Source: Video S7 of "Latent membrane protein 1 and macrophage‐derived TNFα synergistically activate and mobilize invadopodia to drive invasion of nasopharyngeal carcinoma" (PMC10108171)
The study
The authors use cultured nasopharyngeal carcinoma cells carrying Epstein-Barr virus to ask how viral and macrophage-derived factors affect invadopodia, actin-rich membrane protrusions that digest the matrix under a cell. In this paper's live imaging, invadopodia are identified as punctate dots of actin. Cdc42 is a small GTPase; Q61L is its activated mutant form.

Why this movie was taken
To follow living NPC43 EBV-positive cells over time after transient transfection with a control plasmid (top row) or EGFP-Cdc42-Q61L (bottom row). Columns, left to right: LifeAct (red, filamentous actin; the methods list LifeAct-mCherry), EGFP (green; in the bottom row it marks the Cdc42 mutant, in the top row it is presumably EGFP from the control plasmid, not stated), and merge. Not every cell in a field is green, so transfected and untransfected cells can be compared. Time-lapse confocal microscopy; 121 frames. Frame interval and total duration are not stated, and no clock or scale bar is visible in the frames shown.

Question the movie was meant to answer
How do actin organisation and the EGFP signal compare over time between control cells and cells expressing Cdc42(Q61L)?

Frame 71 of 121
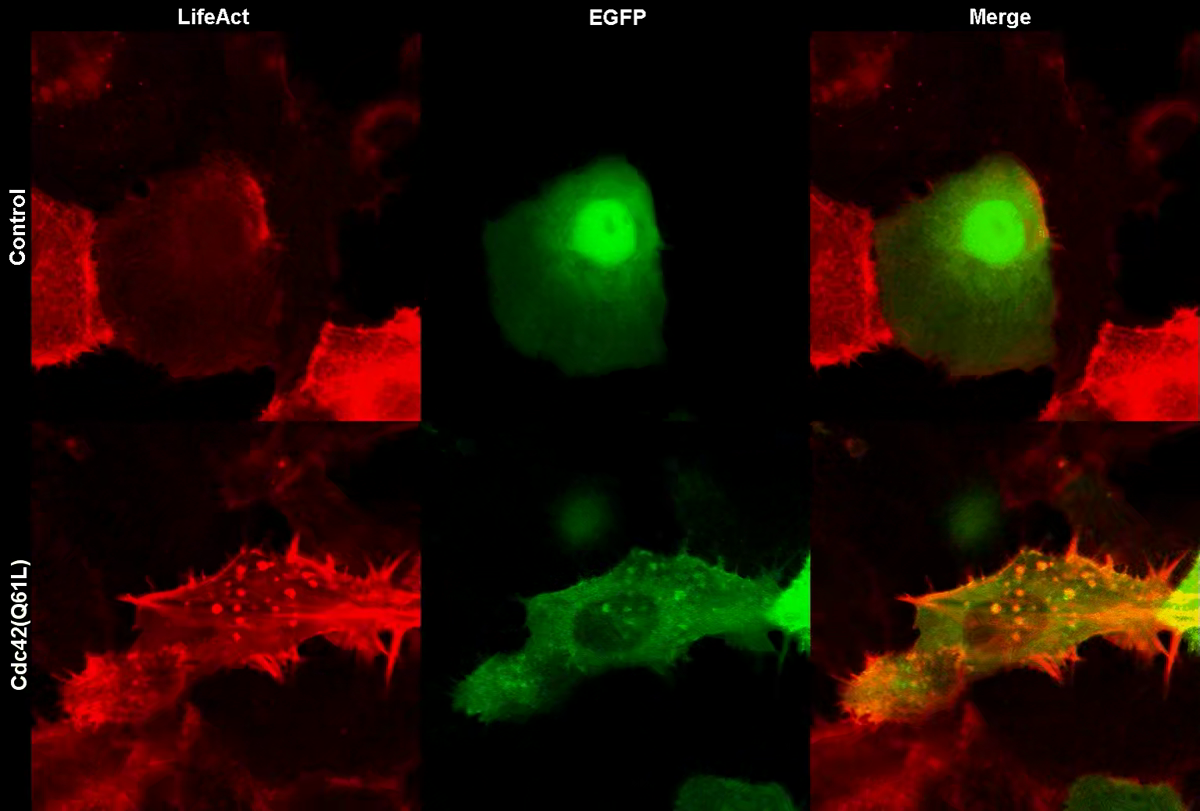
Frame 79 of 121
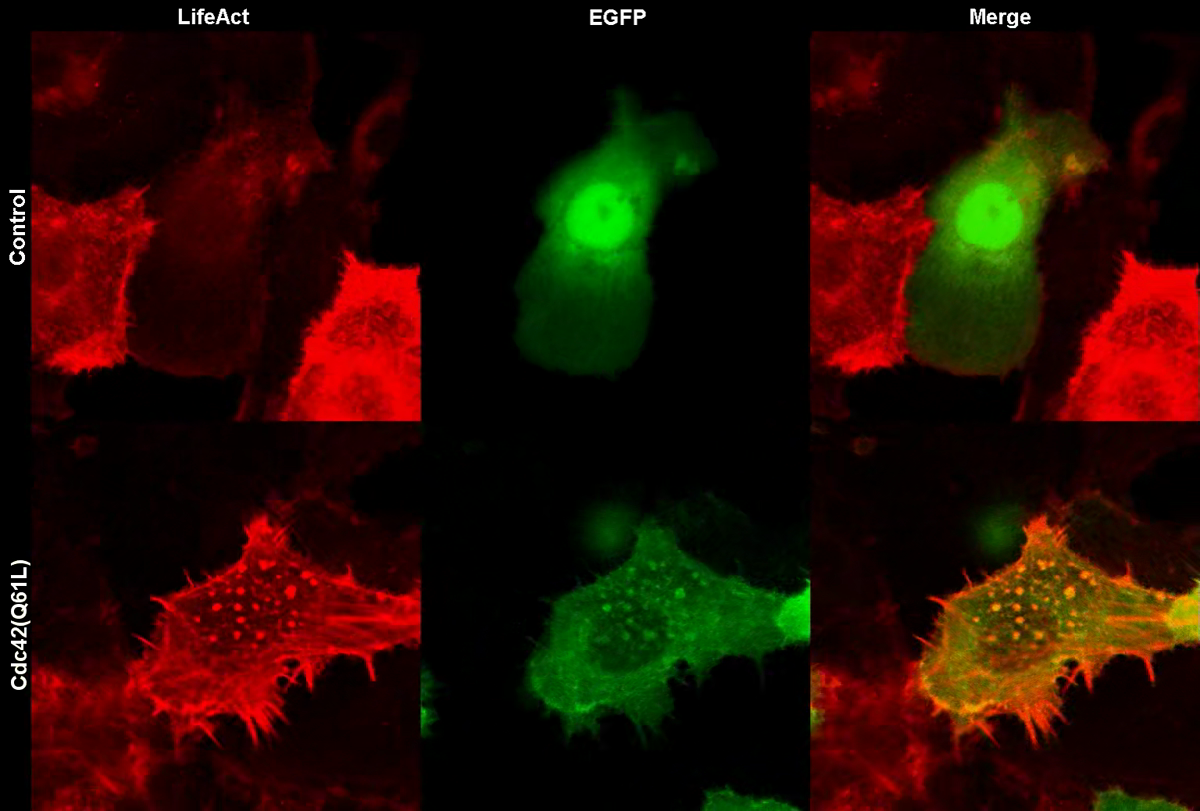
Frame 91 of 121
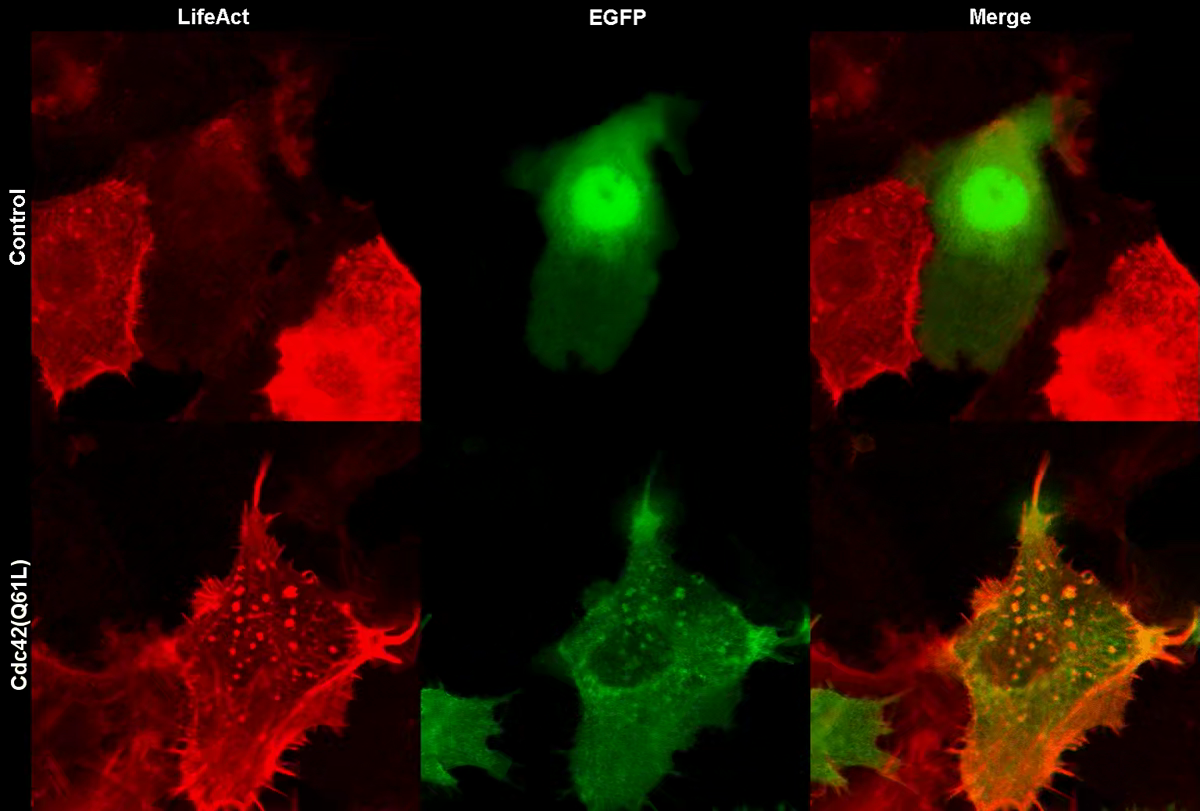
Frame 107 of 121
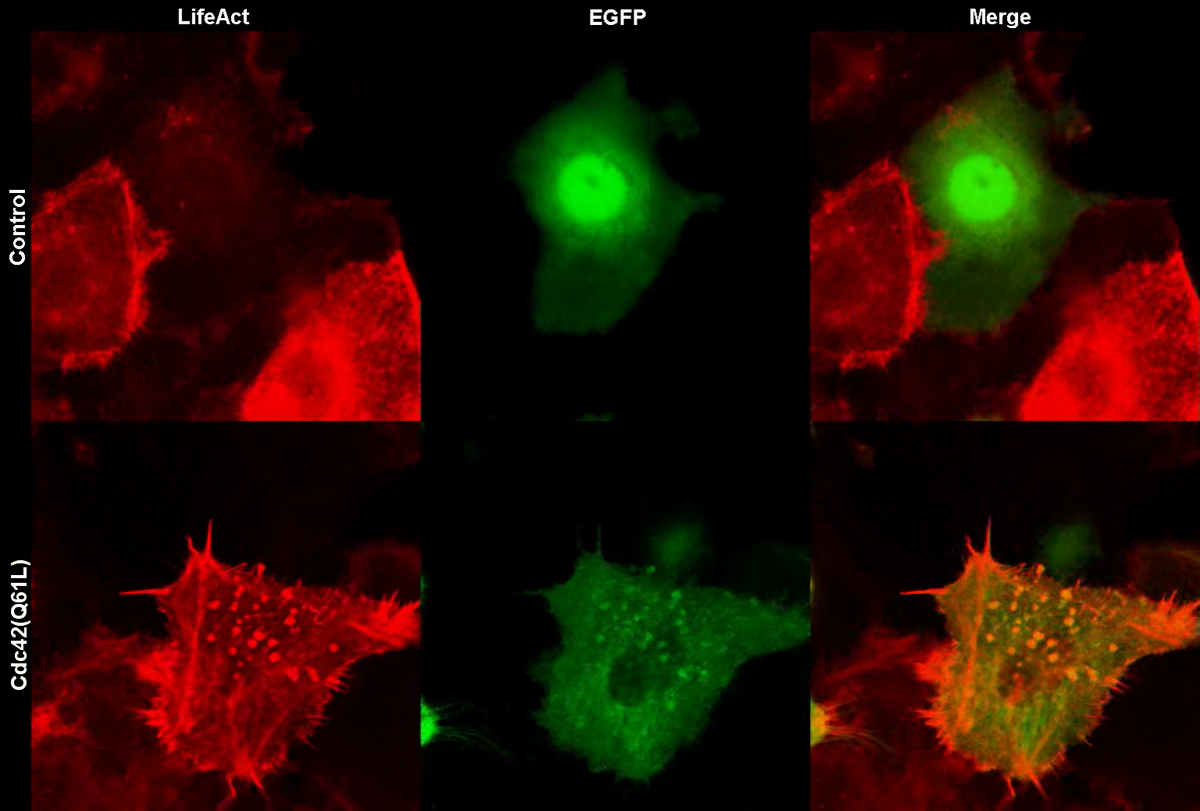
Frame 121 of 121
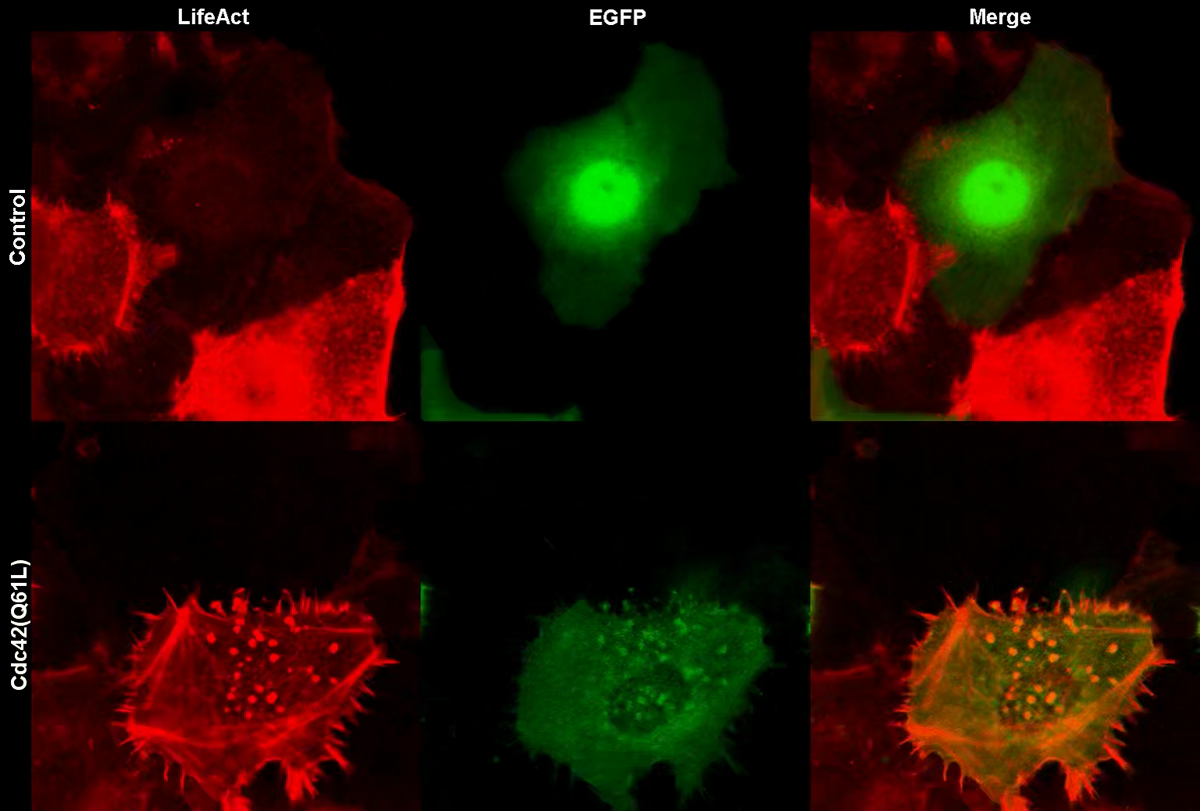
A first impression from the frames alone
Dots reached by the retreating edge look like knob-ended stalks, which may show the side-on shape of the candidate invadopodia. Seen: when the upper margin draws back (about 83-86 and 114-121), actin-rich knobs on short stalks, some with EGFP-Cdc42, lie on or just beyond the edge where dots were lying. Inference: the dots may be end-on views of finger-like protrusions with an actin-rich head, and edge withdrawal lays them over or exposes them. They could be ventral invadopodia pulled out of the substrate, or dorsal/lateral bulb-tipped fingers that are not invadopodia. Large dots that stay sharp inside a clear nuclear shadow leave their depth open, so this bears directly on identity.

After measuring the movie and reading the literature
Some actin dots stay when cell edge withdraws
In one cancer cell with overactive Cdc42, at 9 of 15 places where the cell edge pulled back past an actin dot, a dot stayed in the same spot outside the cell, often with a thin stalk running towards the edge, although what the stalk is remains untested.

The tests that would settle this finding, z-stacks, a membrane dye and fluorescent gelatin with this cell, are not in the file. What follows concerns one Cdc42(Q61L) cell.

The first reader saw knobs on stalks where the retreating margin reached actin dots. They are there: heads lie outside the body at 41-49, 56-59, 83-86, 104-116 and 119-121, many with EGFP-Cdc42 signal.

Are the heads old dots? When the edge passed an established dot, a round actin peak remained within 4 px in 16 of 24 events, or 9 of 15 sites; with sites shifted sideways it was 11 of 139. So many dots stay in place. Not all do. In 8 events no peak remained, and in 5 of these the nearest peak lay 9-17 px inward, as loss, dragging or tipping might give. Looking the other way, only 29 of 79 compact peaks outside the body match an earlier interior dot, against 2.3% by chance. The rest probably include filopodial tips.

Does the stalk show the dot's side-on shape? That is not established. The retained heads did not swing by a stalk length, which speaks against tipping for them. A path brighter than its flanks was measured in 22 of 35 detections, without a control, and was missing in 13. My stalk length was simply the head-to-edge distance, so it cannot show that stalks lengthen. A tether drawn out by the edge is my preferred inference, but a deep head with a dragged shaft remains possible.

The wider movie fits anchoring. Long-tracked interior dots shifted by less than 10 px net while the body centroid moved 55-132 px (14 of 14 printed tracks). Two sites were exposed, covered and exposed again in place, a third with a 5 px shift, and two were eventually lost. This makes a ventral position likely and a dorsal one unlikely, by inference.

None of five other movies repeats it clearly. LMP1 dots rarely approach the margin, TNF-alpha dots move, and one TNF-alpha margin is suggestive but unmeasured.

The paper already plots tiny displacements for these invadopodia (Fig 4D) and uses the movie to show they are sustained. I found no mention of exposed heads or stalks; its supplements were unavailable. The nearest known case I opened is the integrin-anchored retraction fibre that regains adhesion components on respreading (PMC10920918). What is left as new is small: in one cell, dots called invadopodia can be the fixed heads. Cause, force and dependence on active Cdc42 are untested.

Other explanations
1. Pre-existing finger tipped over or exposed side-on (first reader): about 20%. For: knob-and-stalk look; 5 of 8 non-retained events have the nearest peak 9-17 px inward. Against: 16 of 24 keep the head within 4 px. The zero median inward shift was computed only among peaks within 6 px, so it does not exclude swings in the others. A deep fixed head with a dragged shaft is not excluded.
2. Dorsal or lateral bulb-tipped fingers: about 8%. For: no depth data, dots sharp in the nuclear shadow. Against: 14 of 14 printed long tracks shift under 10 px while the body moves over 55 px.
3. New filopodia with bright tips: true for some. For: 50 of 79 outside peaks match no earlier dot. Against as a whole account: 16/24 v 11/139.
4. Migrasome-like or detached remnants: about 5%. For: round bodies on fibres. Against: they were interior actin dots before exposure, and A and B disappear during continued exposure.
5. Dot lost and replaced by a new structure at the same place: about 7%; 10-11 min sampling and ruffling at covered sites leave it open.
6. Artefact (duplicates, compression, mask): unlikely for head positions, possible for weak stalks.

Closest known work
Nearest opened: PMC10920918 (passages): integrin-anchored retraction fibres are left behind and regain adhesion components when the cell respreads over them. Same: fixed anchor, exposure, re-covering. Different: integrin beta5 adhesions, not actin dots with EGFP-Cdc42. What is left as new is only that actin dots called invadopodia can be such fixed heads, in one cell.
PMC10108171 (source, opened): same dots, stationary; no edge crossing described.
PMC4377574 (passages): invadopodia as adhesive vertical actin bundles reaching the nucleus; fits a ventral position, no retraction in passages read.
PMC4103095 (passages): tracks invadopodia and their distance from the edge; exposed dots not in passages read.
PMC3423073 (passages): podosomes in migrating microglia; no stalks in passages read.
PMC11473597 (not opened, abstract): migrasomes on retraction fibres.
Searches 20-22, 26-28, 32, 36, 37 gave no direct match; they cover titles and abstracts of open papers only.

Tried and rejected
Stalk length following edge distance as evidence for a tether: withdrawn, circular by definition.
Zero median inward shift as proof that no head swings: withdrawn as proof, computed only on peaks within 6 px.
Greedy tracking as main evidence: rejected, links capped at 5 px; replaced by the edge-crossing test with shifted sites.
First EGFP body mask: included a blurred green neighbour, replaced.
Every margin knob as an old dot: rejected, 50 of 79 do not match.
A stalk on every exposed head: rejected, 13 of 35 without one.
S6 and S2 as replicates: not counted.

